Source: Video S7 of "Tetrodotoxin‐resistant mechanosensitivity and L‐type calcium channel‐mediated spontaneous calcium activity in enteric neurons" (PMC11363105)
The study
The authors dissect intestine from embryonic, newborn and adult mice, keep it alive in a dish, and use calcium imaging, drugs and mechanical stimulation to study activity of the enteric nervous system (the nerve network in the gut wall) and its relation to gut movement.

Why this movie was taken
It documents the mechanical compression assay, in which a blunt glass probe gently pinches the gut wall. Here the assay is seen from the side, with a force-calibrated glass pipette ending in a small ball (given as about 0.3 mm across); bending of the pipette serves to measure the applied force. The matching figure panel is from E18.5 mouse duodenum. Single greyscale panel; no fluorescent reporter is mentioned for this view, and the movie is not described as a calcium recording. No drug is mentioned. Scale bar 1 mm. There is no printed clock, and the frame interval is not stated. Objects in the frame are not labelled.

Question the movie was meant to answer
How do the gut wall and the pipette behave during the pinch procedure, and what can be learned about the pressure applied?

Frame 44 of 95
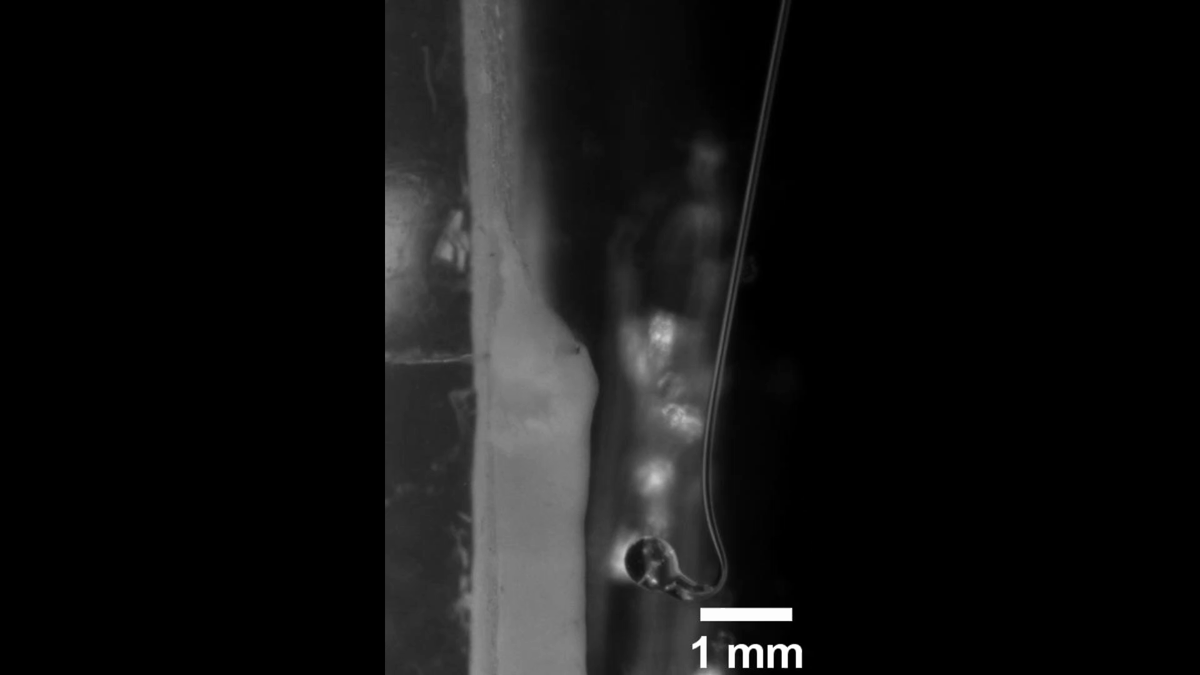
The system is an isolated piece of fetal gut, probably the E18.5 duodenum of the matching figure, lying against what looks like a silicone base, with a pin shaft running into the base near its tapered end. This gut is a living tube about 1.2 mm thick here: an epithelium-lined mucosa inside circular and longitudinal smooth muscle, with enteric neurons and glia networked between and beneath the muscle layers. In mature gut, distension or compression excites mechanosensitive neurons, enterochromaffin cells and muscle, and reflex circuits typically contract the muscle above the stimulus and relax it below. How far these responses work before birth is part of what the assay can test.

The probe will press the wall, and its elastic shaft will bend in proportion to force. Force divided by contact area gives pressure; the ball measures roughly 0.5 mm against the scale bar, larger than the stated 0.3 mm, so that area needs care.

At this frame the gut is unloaded: the ball stands about 0.4 mm clear of a smooth, undented wall, so the shaft's present curve is its zero-force reference. The taper by the pin is probably mounting tension, and one frame cannot show whether the muscle is contracting. Neuronal activity is not visible in this unlabelled view.

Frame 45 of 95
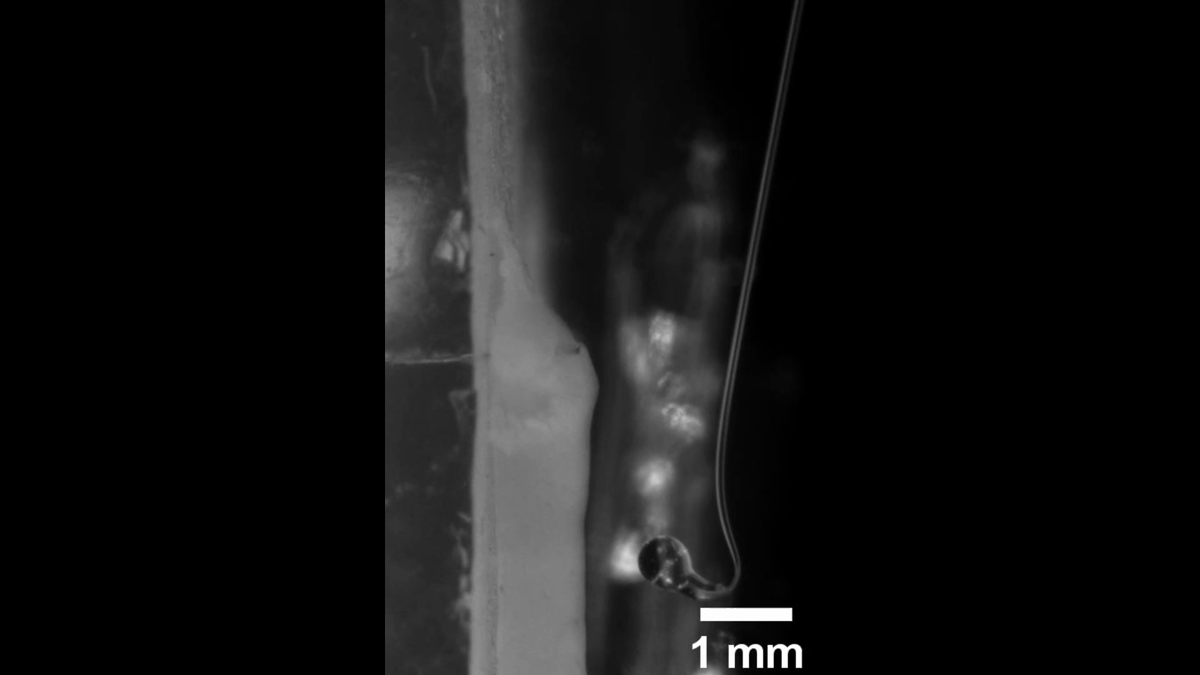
The gut stays at rest while the probe is moved away from it. Its wall keeps the same outline and width, with no dent, constriction ring or bulge appearing, so neither smooth muscle layer visibly shortens over this interval.

The ball's clearance grows from about 0.4 to nearly 0.6 mm, and the shaft shifts by a similar distance along its visible length without changing its curve. The pipette is therefore being carried as a unit by its holder, with no detectable load, which supports the earlier zero-force reading. Only a difference between holder travel and ball travel would report force on the tissue.

The recording of the tissue begins only one frame earlier, with the ball already clear of the wall, so this retreat does not follow a recorded pinch and is probably positioning of the holder. The smooth wall also carries no mark of an earlier one, although a pinch before filming from which the elastic tissue had fully recovered cannot be excluded. Neuronal activity remains untested in this view.

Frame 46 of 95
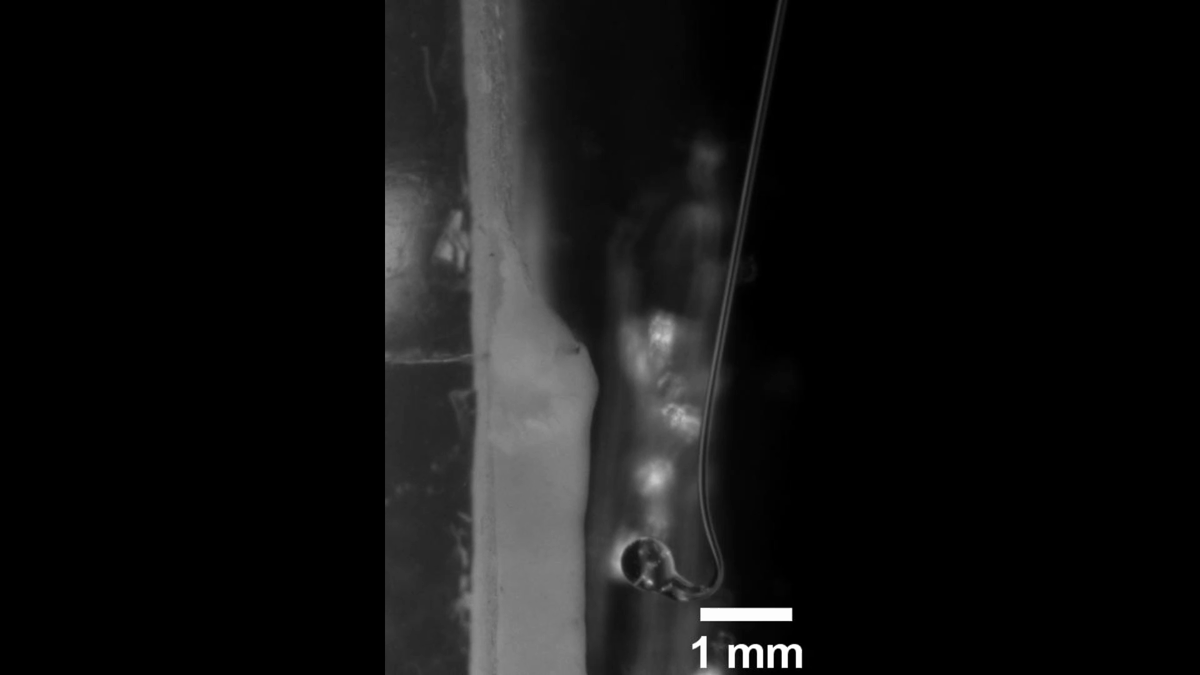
The gut remains unloaded and shows no visible contraction: its wall keeps the same smooth contour and width, although the probe is now coming back toward it. The ball closes about 0.2 mm, leaving roughly 0.4 mm of clearance, so the wall has not yet been touched and its mechanosensitive cells have had no contact stimulus over this interval.

The shaft moves by about the same distance near its top and at its lower bend, keeping its curve, so this is again holder travel without measurable force. Fluid drag at this speed does not bend it detectably either, which helps make later bending attributable to tissue resistance.

The back-and-forth travel fits positioning of the probe before a pinch. In other work, circular muscle of the fetal mouse gut contracts spontaneously from about E14.5, and such contractions were imaged in E16.5 duodenum (PMC8206791). None is seen here, but with an unknown frame interval, this short sample cannot establish quiescence.

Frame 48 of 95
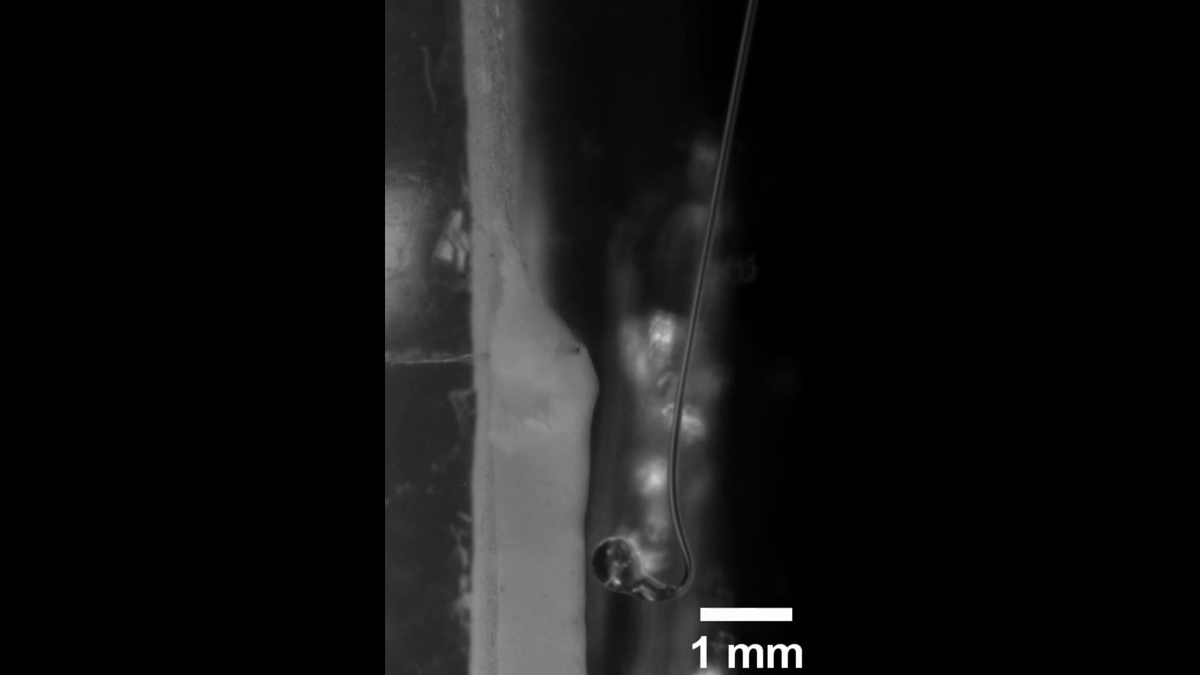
The gut is still at rest, with contact now very close. The probe has come about 0.3 mm nearer, faster in the second half of the interval, leaving a gap of less than 0.1 mm. The wall facing it keeps its straight outline and full width, so the fluid pushed ahead of the ball does not visibly dent the tissue, and the muscle does not visibly contract. The shaft moves as far at its top as the ball does and keeps its curve, so force on the tissue remains undetectable and this is a good unloaded baseline.

The ball faces the outer, serosal surface. In an intact late-fetal tube, compression from this side would pass through the thin serosa and longitudinal muscle to the myenteric plexus and circular muscle, then the submucosa and mucosa. A firm enough pinch would probably strain them all, so a later contraction would not by itself identify which cells sensed it.

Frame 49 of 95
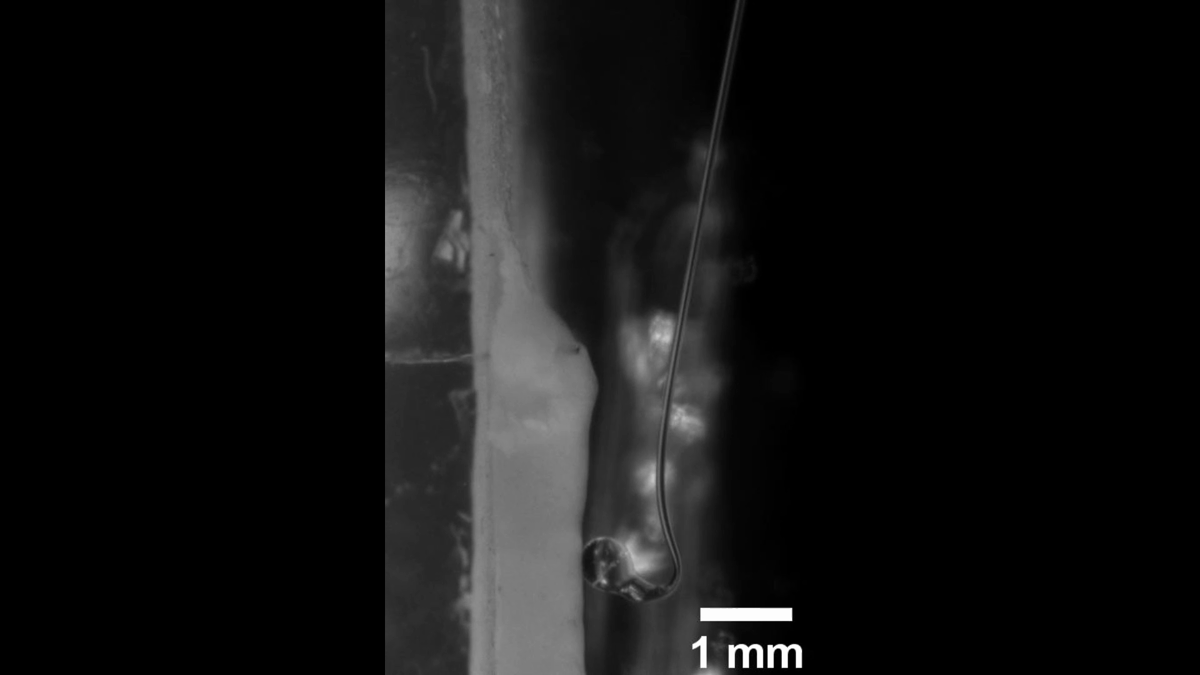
The gut wall has now been met: the ball has closed its last gap of less than 0.1 mm and its front rests against, or just behind, the visible outer surface, so the serosa and the longitudinal muscle beneath it are probably taking their first, very light load. The facing wall yields by only about 0.02 mm, over a stretch of nearly 2 mm rather than as a dent. That fits a soft tube spreading a light touch, although a shift this small is close to what can be measured.

The ball and the upper visible shaft both move about 0.13 to 0.14 mm, equal within measurement error. The pipette is therefore not yet measurably bent, so the touch costs less force than the shaft can report here. Without its stiffness and the true contact area, no pressure could be given in any case.

Beyond this slight shared yielding, the gut shows no constriction. Touch alone has therefore evoked no visible contraction so far, but the deeper layers have hardly been compressed.

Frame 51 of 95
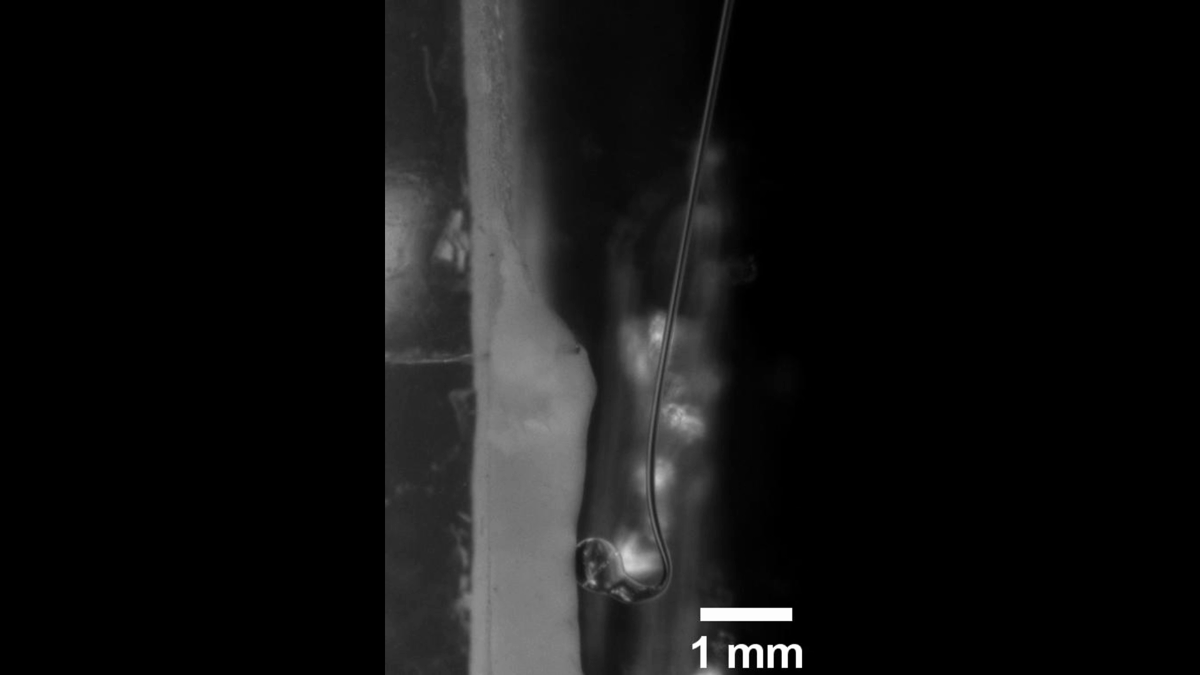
The gut wall is now being indented: its outer surface moves inward about 0.06 mm at the ball, mostly in the second half of the interval, and still 0.03 to 0.04 mm about 1 mm away along the tube in either direction. The load is thus shared by a length of gut several times wider than the ball. The ball's front now looks cut off flat. Since glass cannot flatten, the soft wall is probably folding around it or hiding its tip, so the contact area is likely growing and pressure need not rise in step with force.

The far side stays against the base, so the tube is narrowing. Its lumen probably gives way first, as opposing walls close together before the muscle and myenteric plexus are strongly squeezed. That would keep early resistance low.

The ball travels about 0.10 to 0.11 mm while the upper shaft travels about 0.12 mm. This lag of roughly 0.02 mm is the first measurable sign that the pipette is bending under load. Even the bulge near the pin moves inward by about 0.02 mm, but smoothly and together with the push, with no constriction ring. Passive yielding explains the change, and this light compression has evoked no visible contraction yet.

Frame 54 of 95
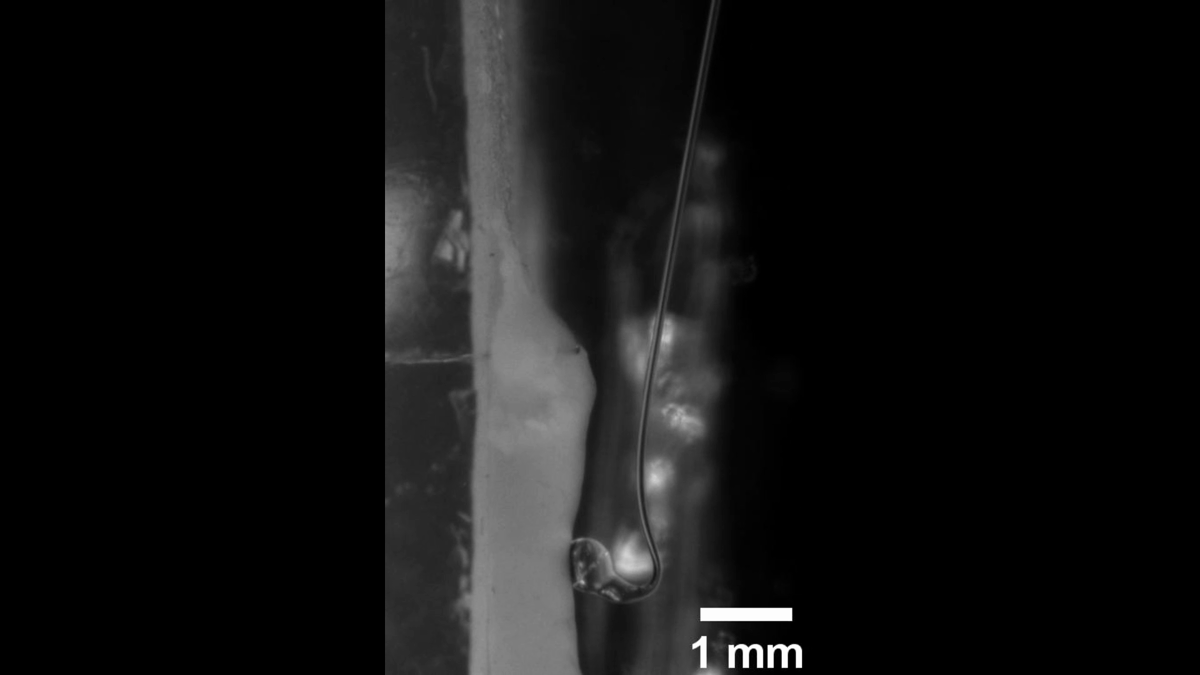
The gut wall keeps yielding as the pinch advances steadily. Marks inside the ball move about 0.10 mm, while the visible serosal edge at the contact moves only about 0.04 mm. More of the ball is hidden by tissue, so the wall is probably wrapping around it. The visible edge then understates the dent, and ball travel since contact suggests nearer 0.28 mm, between a fifth and a quarter of the tube's width. If the ball is instead slipping off-centre around the curved tube, that overestimates compression.

The upper shaft travels about 0.14 mm, ahead of the ball, and its summed lead reaches about 0.05 to 0.07 mm, so the tissue is resisting more. Because contact area is probably growing too, pressure need not rise as fast as force.

The far side stays against the base. About 1 mm from the contact the wall moves in by a further 0.01 to 0.02 mm, so the depression is broad rather than confined to the ball, but there is no constriction ring. Local muscle shortening could be masked by the dent, although passive yielding explains the change so far.

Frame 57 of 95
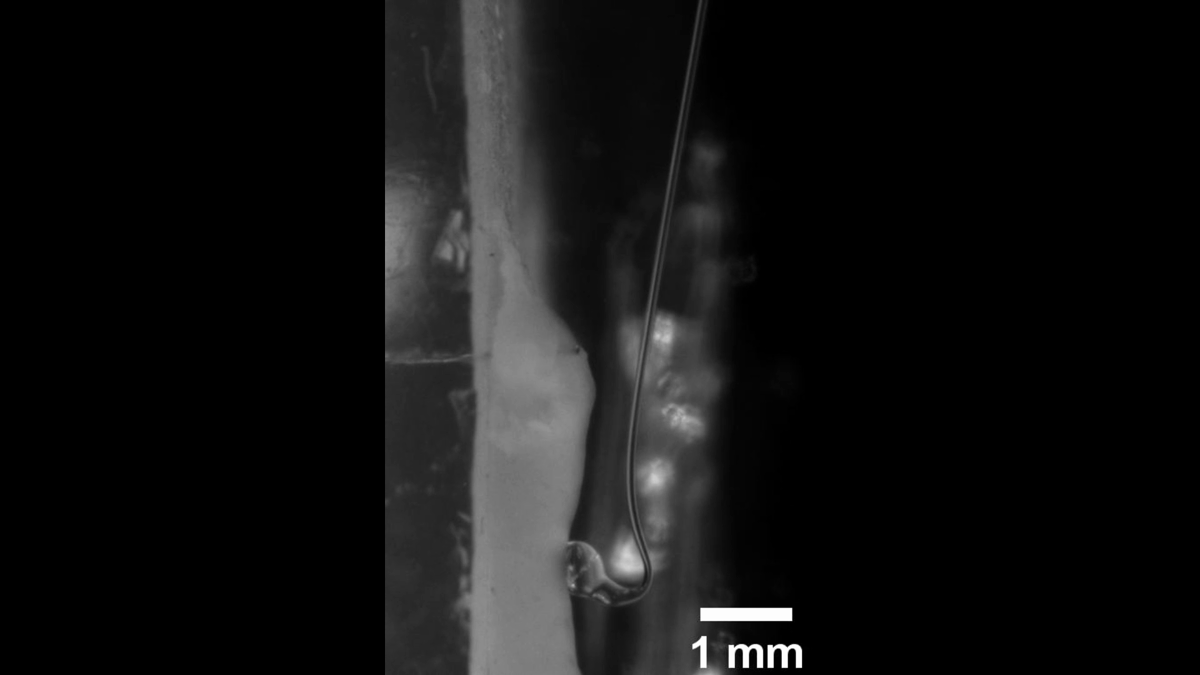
The gut wall is being pressed further in, still without a visible active response. Marks in the ball advance about 0.10 mm, bringing its travel since contact to nearly 0.4 mm, about 30% of the tube's width. The serosal edge beside it yields only about 0.03 to 0.04 mm and looks blurred, as if wall tissue is wrapping around the glass. If the ball is not slipping off-centre, the lumen is probably closing here, and the circular muscle and myenteric plexus are taking more strain.

The upper shaft moves about 0.14 mm against the ball's 0.10 mm, so the tissue's resistance is still bending the pipette further, to a summed lead near 0.1 mm. The ball also shifts about 0.04 mm along the gut, away from the pin. It may be sliding over the serosa or shearing it, or the hooked tip may be rotating, so the load may not be purely compressive, and deflection alone would give only part of the force.

The far side is fixed. The wall away from the pin sinks a little more, but on the pin side the flank stops moving in, and a pale patch of tissue beside the bulge starts to shift toward the probe side. Contents pushed out of the pinch are probably beginning to fill the neighbouring tube. Any contraction is absent, or too slow, small or local to show.

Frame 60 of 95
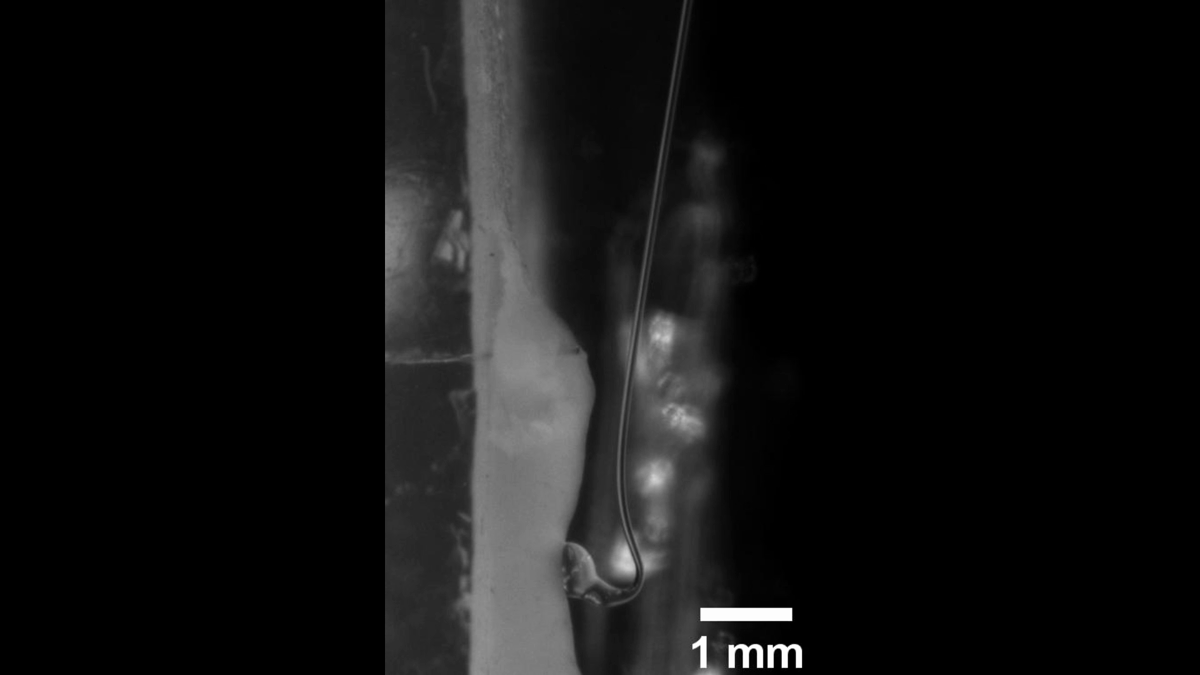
The gut wall gives way further under a steady push, still as a passive dent. Marks in the ball advance about 0.09 mm and the serosal edge about 0.03 to 0.04 mm, while the wall on the pin side slopes more steeply into the contact. The outer layers are therefore probably being stretched around the glass as well as squeezed. Ball travel since contact is now nearly 0.5 mm, almost 40% of the tube's width if the ball is not slipping.

The upper shaft moves about 0.16 mm, nearly twice as far as the ball. Its summed lead is now roughly 0.17 mm, so tissue resistance is clearly bending the pipette, although only its visible part can be judged. Sideways drift is smaller than before, which slightly weakens the case for continuing slip.

The far side is fixed, and the flank toward the pin holds its outline while the pale patch near the bulge moves slightly more toward the probe side. That fits tissue and contents being pushed along the tube, not muscle shortening, and no contraction or relaxation spreads visibly from the pinch. Whether enteric neurons are firing remains unknown.

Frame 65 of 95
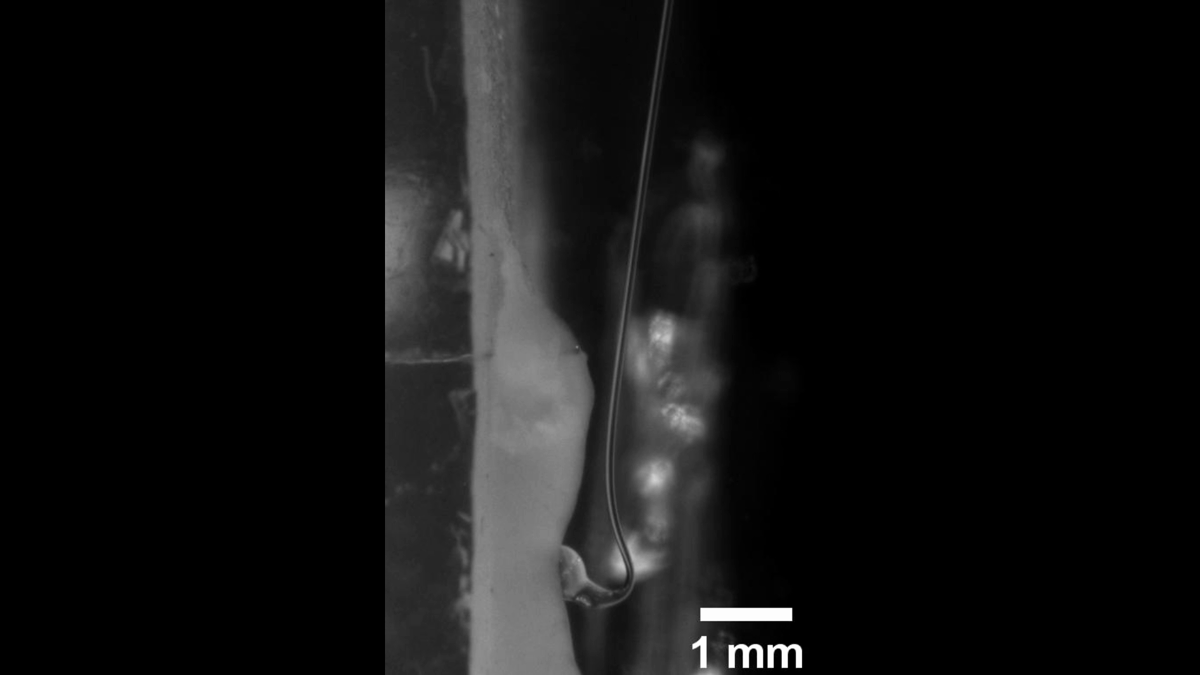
The gut wall is still being squeezed without a visible active response, and its resistance to further compression is higher than early in the pinch. Marks in the ball advance about 0.10 mm and the serosal edge only about 0.04 mm, so more glass is hidden by tissue. Ball travel since contact nears 0.6 mm, about 45% of the tube's width if the ball is not slipping. The upper shaft moves steadily by about 0.2 mm, bringing its summed lead to about 0.27 mm.

For each unit of ball travel, the shaft now gains about one unit of lead, slightly more than in the last interval and well above the fifth to a third seen early. Lumen closure and compaction of the opposed walls would explain this, as would growing contact; muscle tone cannot be excluded.

The ball drifts about 0.03 mm away from the pin again, so sliding, shear or tip rotation remains likely. On the pin side the wall between dent and bulge rises by about 0.01 mm, and the pale patch near the bulge shifts another 0.03 mm toward the probe side. Displaced contents are probably swelling the neighbouring tube, and no constriction ring forms.

